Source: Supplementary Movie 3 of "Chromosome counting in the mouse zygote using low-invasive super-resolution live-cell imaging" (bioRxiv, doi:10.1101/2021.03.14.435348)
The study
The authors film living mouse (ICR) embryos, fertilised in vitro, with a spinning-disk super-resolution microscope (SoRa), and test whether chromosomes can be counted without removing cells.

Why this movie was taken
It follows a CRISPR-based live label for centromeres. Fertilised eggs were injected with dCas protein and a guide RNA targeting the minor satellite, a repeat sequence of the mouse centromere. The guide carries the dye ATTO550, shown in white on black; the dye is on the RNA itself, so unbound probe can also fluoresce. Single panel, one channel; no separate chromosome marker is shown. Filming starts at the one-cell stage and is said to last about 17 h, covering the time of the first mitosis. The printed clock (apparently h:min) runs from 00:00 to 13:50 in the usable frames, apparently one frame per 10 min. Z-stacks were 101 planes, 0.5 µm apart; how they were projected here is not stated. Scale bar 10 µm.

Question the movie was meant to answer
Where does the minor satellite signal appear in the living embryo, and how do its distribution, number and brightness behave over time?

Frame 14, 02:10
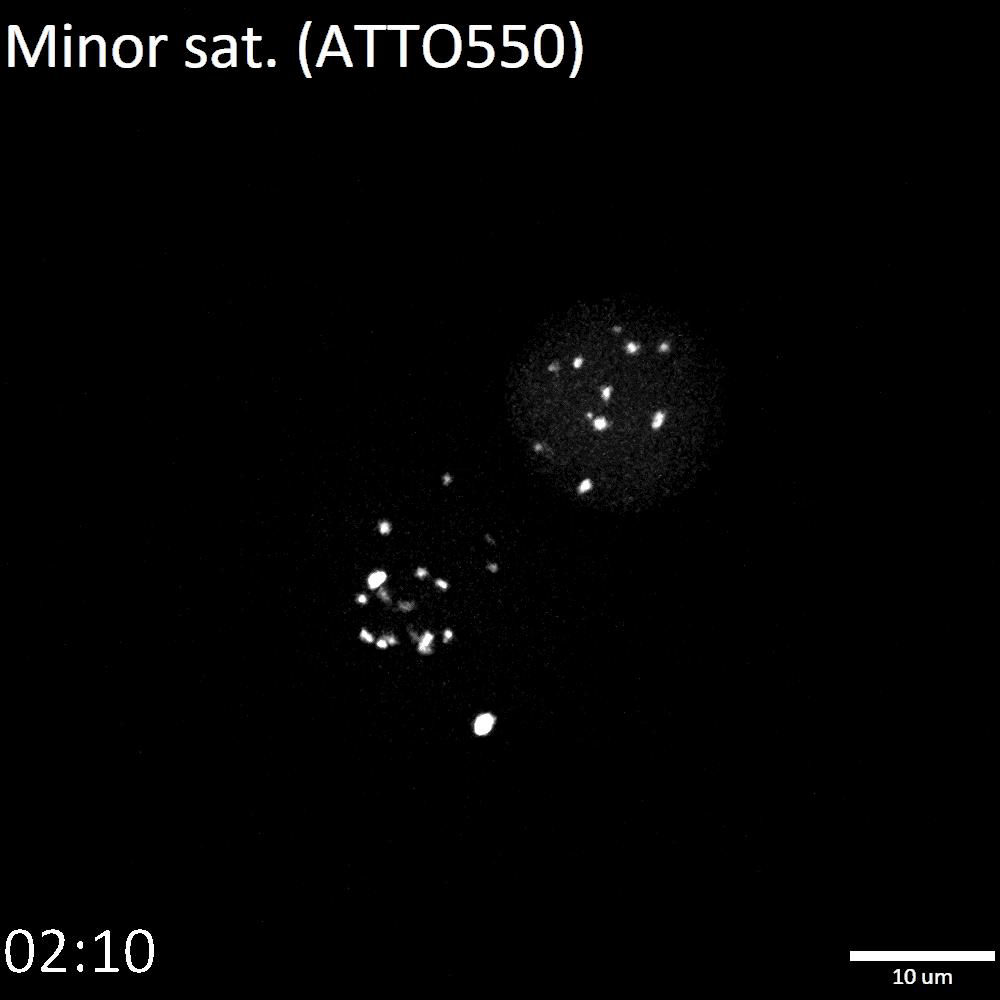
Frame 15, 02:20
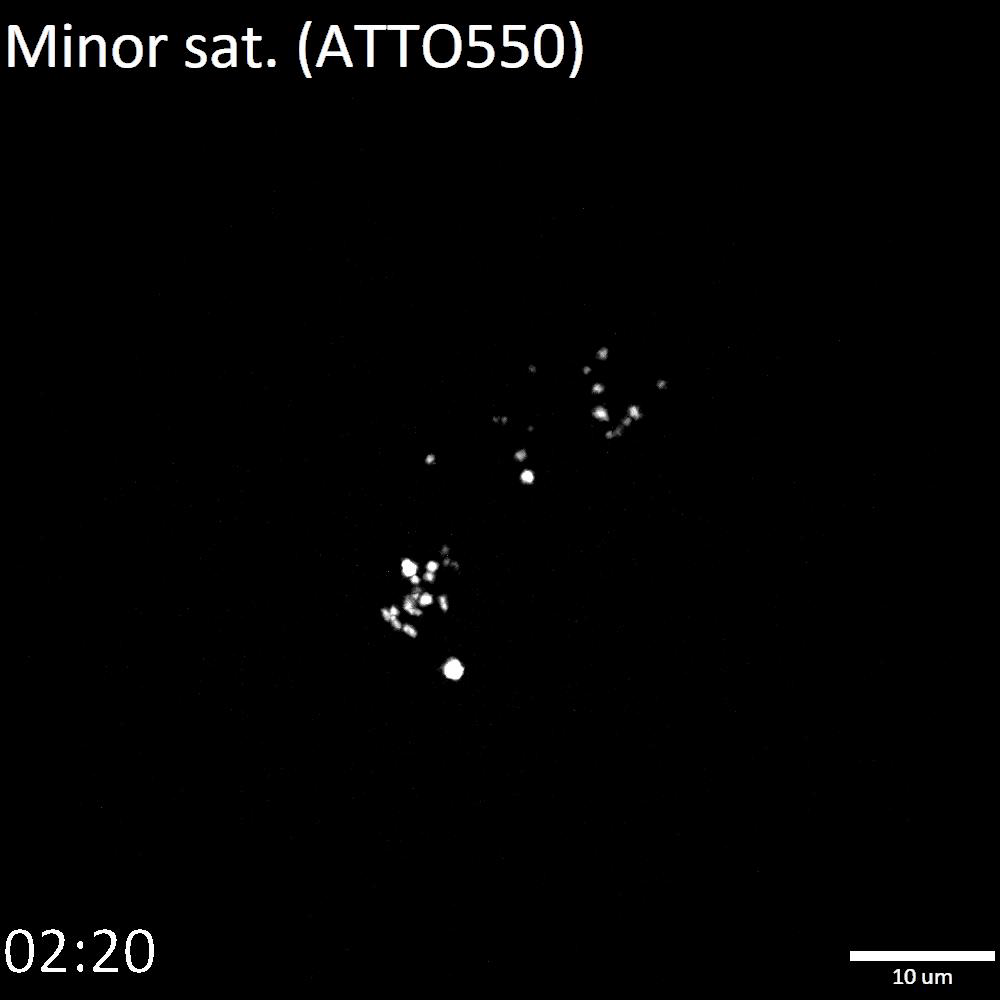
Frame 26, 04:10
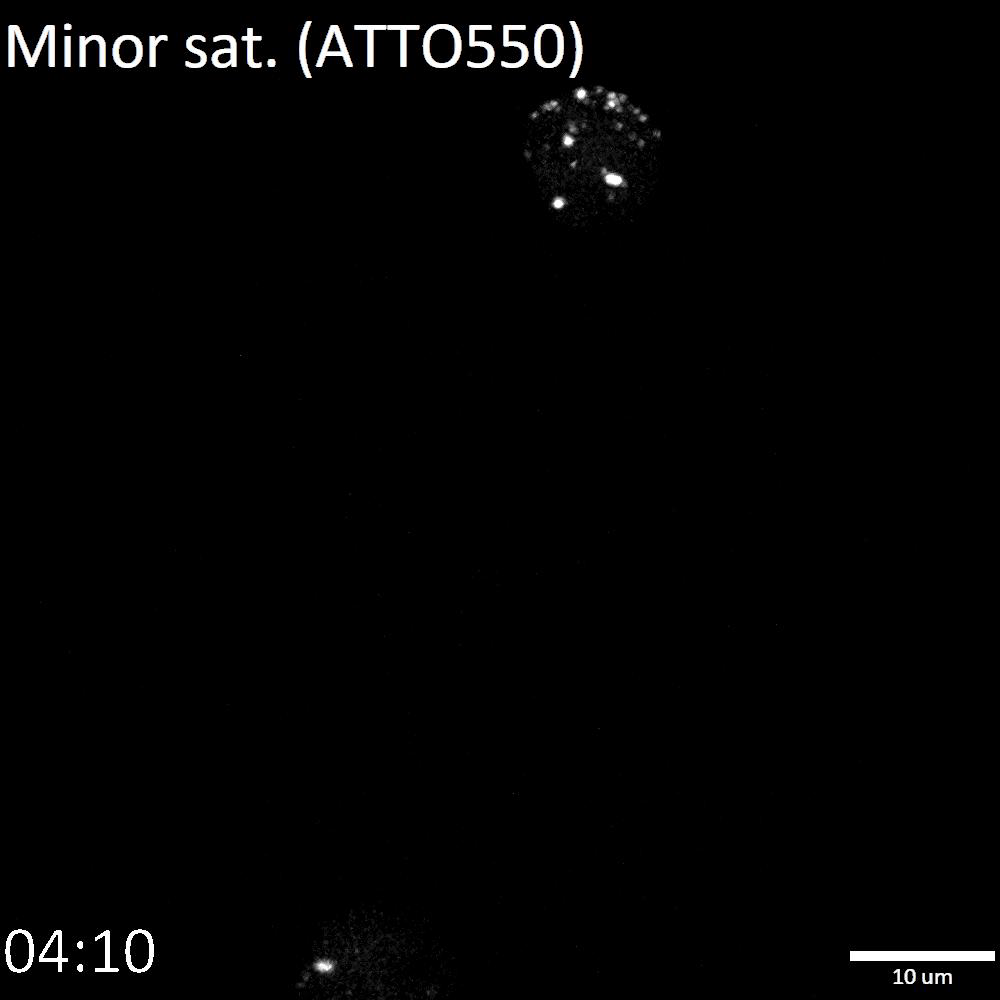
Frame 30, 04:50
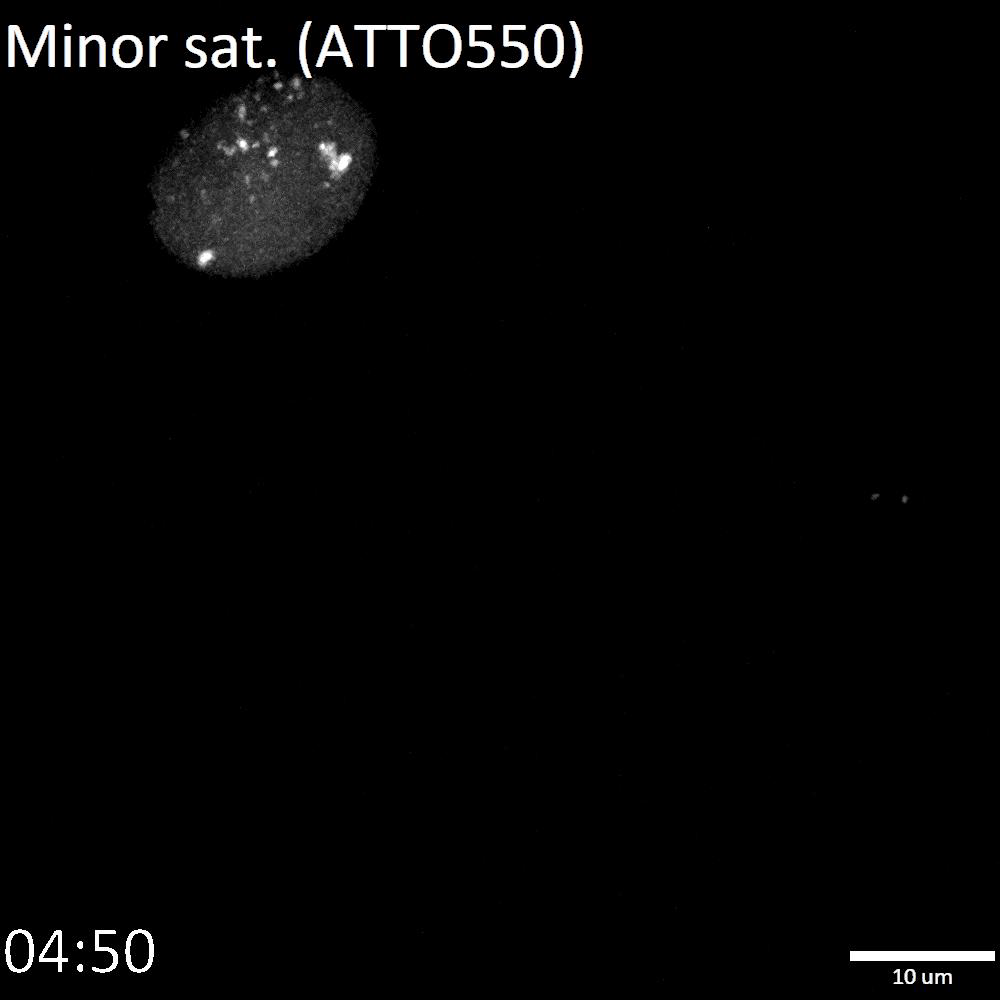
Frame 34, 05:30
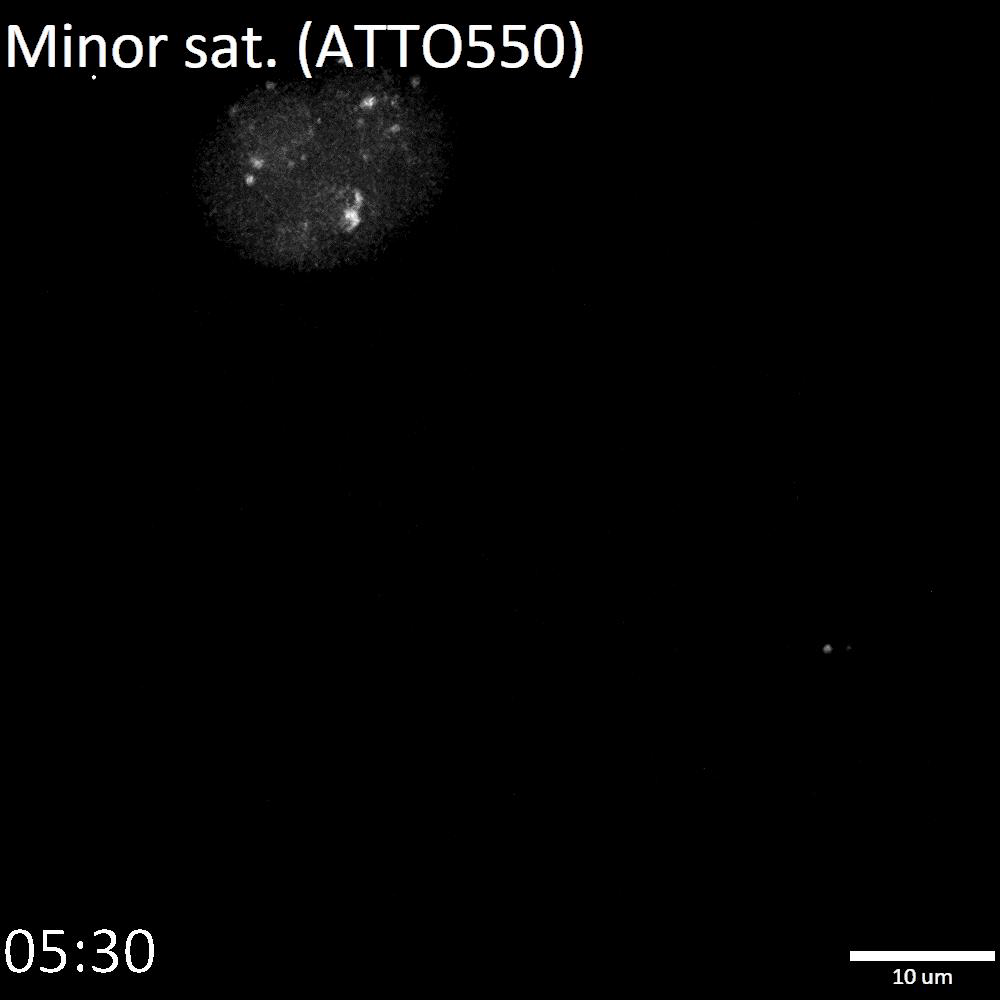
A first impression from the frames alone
The outsized minor satellite foci trail on the sister-facing side while ordinary centromeres lead poleward. Frames: at 03:30 the brightest focus is drawn out along the later division axis. The second outsized focus, at the opposite end of the plate, is two-lobed in about the same direction. At 03:50 the brightest foci of both sets lie on the sides facing each other, roughly in mirror image. At 04:10 the visible nucleus has its small foci capped on the far side and its brightest foci on the near side; this layout is still recognisable at 05:00. The notes recorded the poleward cap but not that the outsized foci are the exception. Knowledge: centromeres normally lead in anaphase. Inference: these arrays may be only partly covered by the kinetochore, so the excess repeat trails. Their sisters may separate late, or they may be wrongly attached. Their position at the plate ends could also give them a longer or more lateral path. Projection and the 10 min interval limit the claim to one embryo.

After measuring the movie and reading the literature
Two biggest centromere spots separate late, once
In one dividing mouse zygote the two brightest centromere-repeat spots were still joined when four other bright pairs had parted, and ten minutes later they lay towards the cell middle, but brightness did not predict trailing afterwards or in a second embryo.

The tests come out against part of the claim. When the two brightest foci of each set are chosen by rule, they trail at 03:40 only (p=0.002-0.005, and 0.06-0.07 once lateral position is allowed for). At 03:50 and 04:10 there is no significant trailing (p=0.14-0.24 and 0.52-0.70), because another very bright focus leads. The smaller p values I first obtained for those frames used foci picked because they trailed. Brightness has no consistent relation to poleward position, two small foci in the lower set trail further than any outsized one, and a second embryo, Movie 5, shows no trend (rho 0.06).

What remains is a narrower event in one embryo. On the metaphase plate sister centromeres lie about 1 µm apart. At 03:30, apparently the authors' anaphase onset, the two outsized pairs are 1.65 and 1.49 µm apart, while the next four bright pairs have reached 2.21-2.76 µm. Signal still fills the middle of 2 of 2 outsized pairs and is nearly absent in 4 of 4 others. Simulated saturation does not shift lobe spacing, though it could fill the gap. Dim pairs could not be matched reliably, and the median over all matches is 1.55 µm, so the lateness is shown only against bright pairs. At 03:40 the outsized daughters are the two brightest in each set and rank 1st and 3rd most trailing of 32, and about 4th and 10th of 29.

The first reader missed that the largest focus was a late arrival: it was off the plate until 02:40 and in it at 02:50. Late-aligning chromosomes lag more often, and small sister distance and stretched kinetochores accompany 'lazy' anaphase chromosomes. A transient attachment problem is my preferred cause (about 0.35), but it is untested: there is no kinetochore, spindle or chromosome marker, and the other outsized focus was not seen to align late. Plate-edge geometry in projection (0.25) and extra cohesion in large repeat blocks (0.2) remain open. In the paper's Fig. 6C outsized foci lie both at poleward tips and near the middle, which argues against size alone.

The paper shows outsized foci before anaphase in all three counted embryos, and I found no comment on their size or separation. The nearest known result is the lazy kinetochores of human cells. What is new is one mouse zygote with two such chromosomes. Original z-stacks at one-minute intervals, with CENP-A and H2B, would decide it.

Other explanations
1. Large array as such separates late (extra cohesion or catenation, or excess array outside the kinetochore). FOR: both largest pairs are late, smaller bright pairs are not; extra cohesin at ectopic heterochromatin gives late disjunction and stretching in flies (PMC4188515). AGAINST: no consistent brightness-position relation, Movie 5 shows none, several of the brightest foci in Fig. 6C are at poleward tips. About 0.2. 
2. Plate-edge geometry or spindle tilt in projection. FOR: frame 23 trailing falls to p about 0.07 after lateral correction, and the rule-based effect is gone in frames 24 and 26; both outsized foci sit at plate ends. AGAINST: does not by itself explain the bridged sister signals; another pair at the right end (575,526 / 556,561) is 2.76 µm apart with a dark gap. About 0.25. 
3. Bound dCas or probe aggregates holding sisters together. FOR: dye is on the RNA; clumps lie off the embryo in Movie 5. AGAINST: near-equal lobes that go to both daughters. No label-free control exists. About 0.1. 
4. Broad bright spots fill the gap optically. Clipping control shows peak spacing is preserved, but saturation can fill the gap itself, so 'bridged' is weaker evidence than the lobe spacing. About 0.1.

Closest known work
NEAREST: PMC8668953 (opened; a commentary on Sen, Harrison et al.): 'lazy' anaphase kinetochores in human cells, predicted by small sister distance and associated with stretching. Same: small sister distance, stretching, trailing. Left as new: only that the two largest minor satellite foci of one mouse zygote behave so. 
PMC6359495 (opened): late-aligning chromosomes lag more; same order of events for one focus here; human cancer lines, many cells. 
PMC4188515 (opened): ectopic heterochromatin disjoins late and stretches; Drosophila, away from the centromere. 
PMC10183824 (opened): dCas9-CENP-T on repeats causes missegregation and bridges; the effector is CENP-T. 
PMC8052823 (opened): minor satellite copy number varies over 10-fold between mouse genomes; not anaphase behaviour. 
PMC6680117 (abstract in search only): merotelic or lateral attachments in mouse eggs. Muntjac kinetochore-size work: recalled, searched for, not retrieved.

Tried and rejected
Trailing persisting to 03:50 and 04:10: my first test picked foci by eye and was circular; the rule-based test does not support it. General brightness rule: rejected. Axial pair autocorrelation recovers the metaphase spacing of about 1 µm (positive control) and its spread at frame 22, but cannot identify pairs. Automatic tracking of the outsized focus failed in frames 8-13 and 17, where blobs merge; crops were used. Movie 5 connected components merged bright foci, replaced by local peaks. Fig. 6C judged by eye, as figures are not in the sandbox. Identity across 10-min steps rests on left-right order; the lower set is dim and leaves the field after frame 24. Integrated brightness is clipped, so near-equal lobes are approximate.

